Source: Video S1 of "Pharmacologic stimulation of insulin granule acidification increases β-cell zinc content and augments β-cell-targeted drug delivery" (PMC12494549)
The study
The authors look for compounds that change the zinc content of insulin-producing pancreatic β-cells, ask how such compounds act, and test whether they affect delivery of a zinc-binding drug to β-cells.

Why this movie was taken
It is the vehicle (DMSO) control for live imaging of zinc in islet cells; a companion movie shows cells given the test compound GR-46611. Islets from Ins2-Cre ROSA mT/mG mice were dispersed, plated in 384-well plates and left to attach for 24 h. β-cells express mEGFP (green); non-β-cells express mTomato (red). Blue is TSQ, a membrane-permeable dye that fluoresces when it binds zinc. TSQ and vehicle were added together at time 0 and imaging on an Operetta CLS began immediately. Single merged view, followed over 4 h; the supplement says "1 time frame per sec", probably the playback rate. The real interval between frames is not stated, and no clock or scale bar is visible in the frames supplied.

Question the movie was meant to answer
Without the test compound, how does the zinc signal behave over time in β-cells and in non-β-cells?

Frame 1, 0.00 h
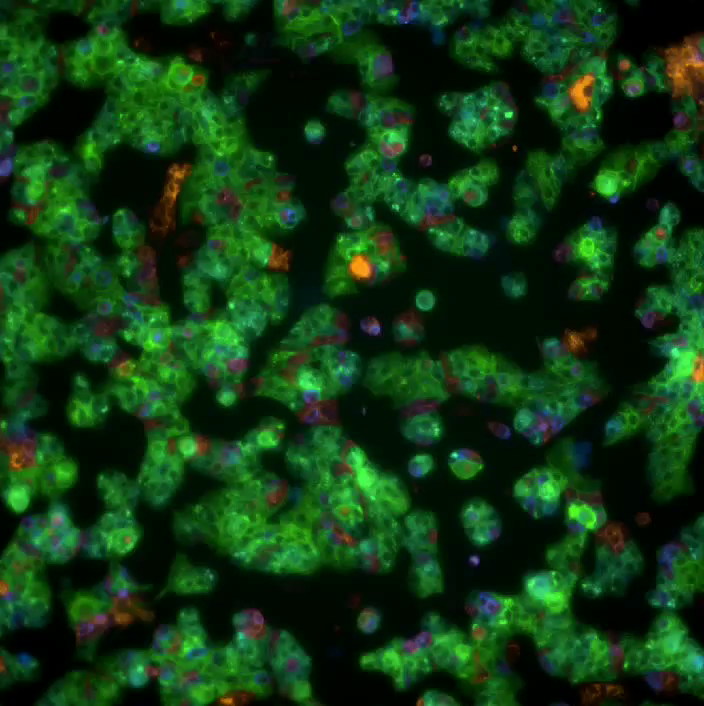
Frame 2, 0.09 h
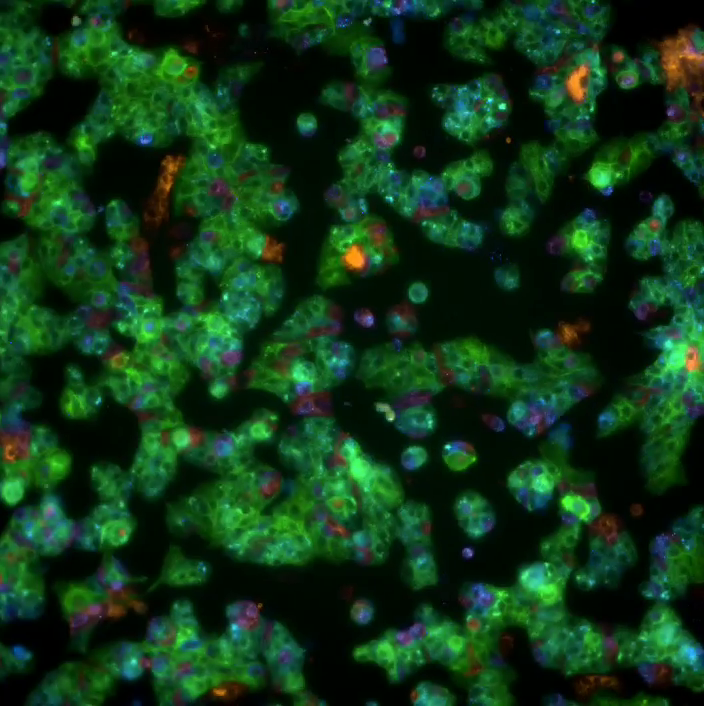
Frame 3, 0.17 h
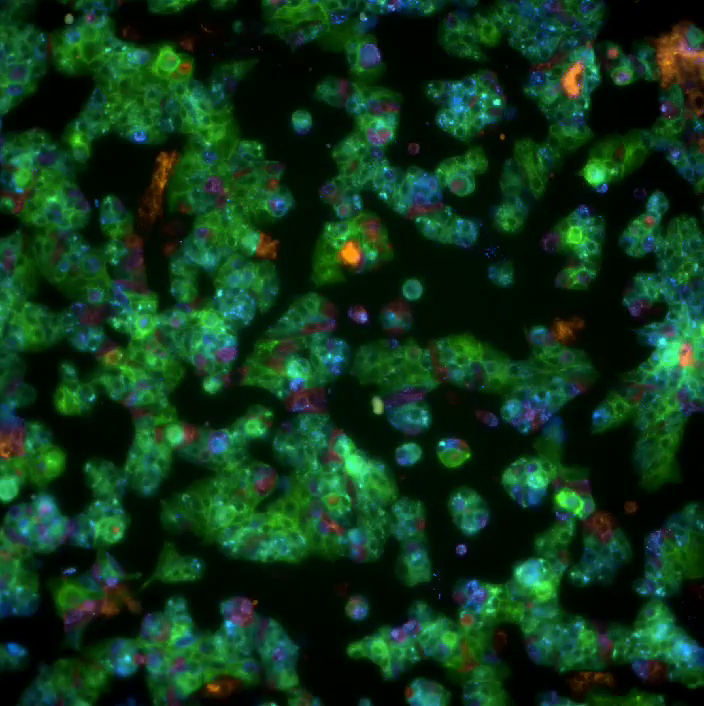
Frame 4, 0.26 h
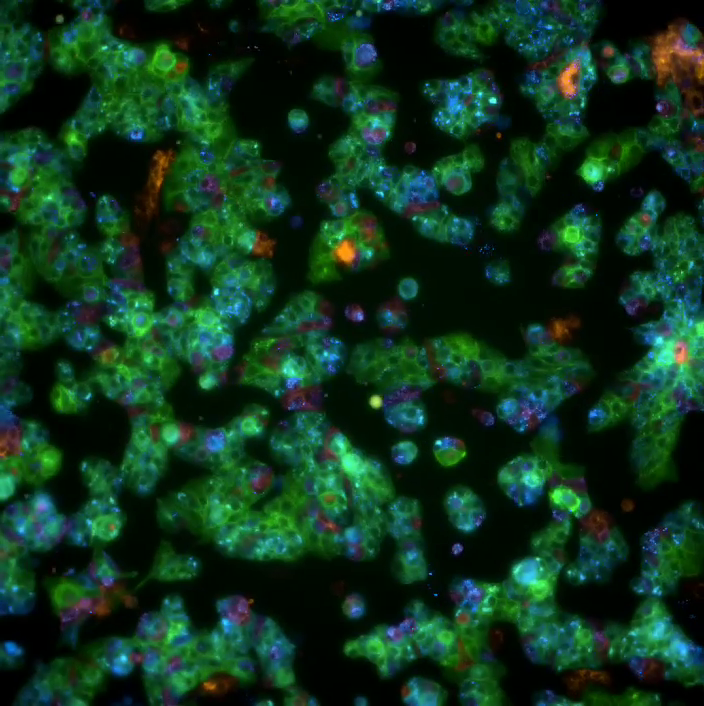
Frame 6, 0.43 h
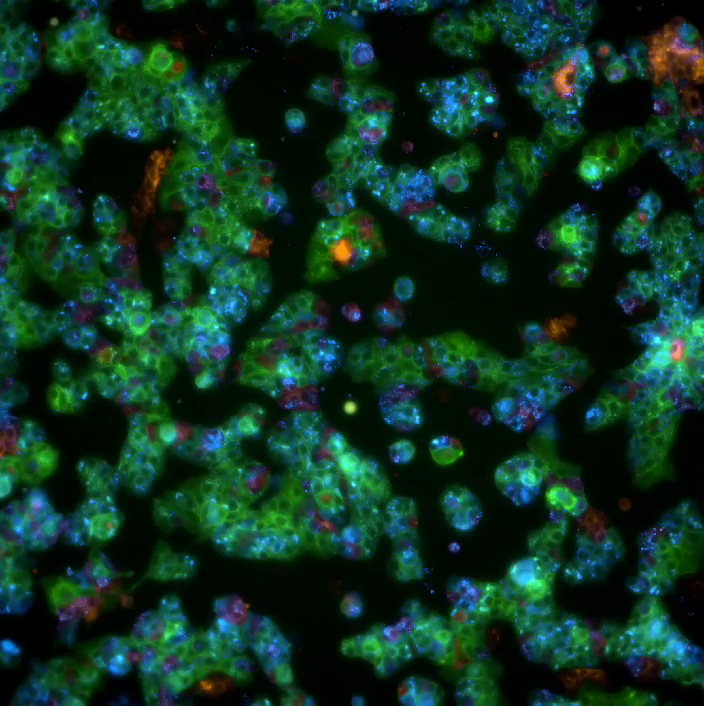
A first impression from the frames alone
Non-β-cells look like at least two classes: one labels early and becomes punctate, the other stays TSQ-poor. Seen: some mTomato cells already carry TSQ at the first frame, when most β-cell sheets are weak, and they become densely speckled. Other mTomato bodies stay TSQ-poor or gain only a few specks over 4 h. The notes mostly average non-β-cells into one curve, which would hide this split. Established: α-cells express ZnT8 and contain granular zinc; endothelium and stroma are not expected to have a comparable granule store. Inference: the early-labelling class may be endocrine (α or δ) and the TSQ-poor class non-endocrine or dying. The early lead over β-cells is unexplained; it could mean cytosolic or protein-bound zinc that TSQ reaches first, more dye uptake, autofluorescence, or an overlapping β-cell.

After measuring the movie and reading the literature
Non-β islet cells differ widely in zinc staining
Among red (non-insulin) islet cells, many gain bright zinc-dye signal and about one in ten stays nearly dark for four hours; a minority is bright at the very start, but the movie cannot show whether these are two separate classes or which cell types they are.

The red cells here are everything without the β-cell label. The first reader proposed two kinds: one labelling early and becoming speckled, the other staying poor in zinc dye.

What this movie cannot test comes first: there is no marker, no viability dye, no undyed well and no zinc chelator, so identity and zinc specificity of the red cells are untested.

The wide range is seen. Among 12 isolated red objects in this movie and Video S2, 7 are clearly TSQ-positive, 3 are poor and 2 are ambiguous. The red rod stays at or below about 10 grey levels in all 47 frames. Overall 12 of 118 red ROIs here and 5 of 97 in S2 finish below 25; β-cell areas also have a low tail, with 6 of 118 and 6 of 97 red ROIs below the β 5th percentile, about chance. Neighbouring light is a strong contributor (rho 0.77).

Two classes are not shown. Eighty low-overlap ROIs fit one component better than two, but simulations show that the tests often miss overlapping classes (2-4 of 40 for the dip test with 15% low cells). Other fits favour two. I therefore call it undecided.

The early lead is mixed. The median lead over local β-cells ranges from 0 to 9 levels depending on the β mask here and from -5 to +4 in S2. A minority, 22 of 118, exceeds the β 95th percentile in frames 1-2, and this excess fades. S2 has 10 of 97 at frame 1 and 5 of 97 at frame 2. Early-bright cells gain specks, but so do the others, and they are smoother relative to their brightness. So the link from early to speckled is not special.

Mixed composition remains the most likely cause (about 0.6). Source Fig S2 shows two side-scatter clusters of non-β cells, while Fig 3B has one TSQ peak. Human islet cells sort by zinc probe into β, α and mostly hormone-negative groups. However, TSQ failed to separate β-cells from 293 cells in another study, so brightness alone should not name a cell type.

The source pools non-β cells and mentions α- and δ-cell zinc in its Discussion. What is left as new is small: unlabelled single-cell traces and an early-bright minority in one field. Raw channels with glucagon, somatostatin and CD31 staining plus no-dye and TPEN wells would decide it.

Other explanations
1) Overlap and out-of-focus β-cell light. For: red ROI final blue correlates with its surrounding ring (rho 0.77 main, 0.69 S2). Against: 12 isolated red objects still span the range. About 0.5 as a major contributor.
2) Dead or autofluorescent red bodies at the TSQ-poor end. For: the small round TSQ-poor cells are static, dim orange spheres; flow cytometry of PI-negative cells shows one TSQ peak. Against: the rod keeps texture for 4 h. About 0.4 for the round ones; no viability dye in the movie.
3) Rounded, thick or damaged cells load or look bright first. For: excess in the upper tail at frames 1-2 that fades by frame 47; smoother early cells. Against: isolated red and green cells did not differ (4 vs 3; 8 vs 5), though too few to decide. About 0.4 for the early-bright minority.
4) Early cytosolic or protein-bound zinc in non-β cells. For: same upper-tail data. Against: not repeated clearly in S2; no chelator control. About 0.15.
5) Colour mixing (blue without green looks bluer). For: the median lead shrinks to 0-3 levels with stricter β masks. Against: 22/118 ROIs are truly bright in main. About 0.3 as a partial source.
6) Unrecombined β-cells that remain red. Untestable; about 0.15.

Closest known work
PMC10567109 (passages opened), nearest: zinc probe DA-ZP1 separates human islet cells into bright β, intermediate α (~95% GCG+) and low, mostly non-hormonal cells. Same: non-β cells differ in zinc-probe signal by type. Differs: human, another probe, sorted and stained rather than live. PMC7898467 (passages opened): DA-ZP1 enriches β-cells, whereas TSQ failed to discriminate EndoC-βH1 from 293 cells; cautions against reading identity from TSQ. PMC4571871 (passages opened): granular zinc imaged with Zinpyr-4 in mouse α-lineage cells, lower after ZnT8 loss. Source PMC12494549 (passages opened): pooled non-β curve. Left as new: only unlabelled live TSQ traces of single mouse non-β cells, and an early-bright minority in one field.

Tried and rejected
My first draft said there was no early lead and no two classes: both too strong. The β mask was biased by TSQ's own green (G/B about 0.58) and the dip test lacks power. Ring comparison as proof of a lead (36.4 vs 27.0): rejected, rings include background. Orange versus crimson as two red classes: rejected, the difference is largely added blue. Orange forcing blue to zero: not general (object 13 rises 26→119, a check, though a neighbour may have moved over it).

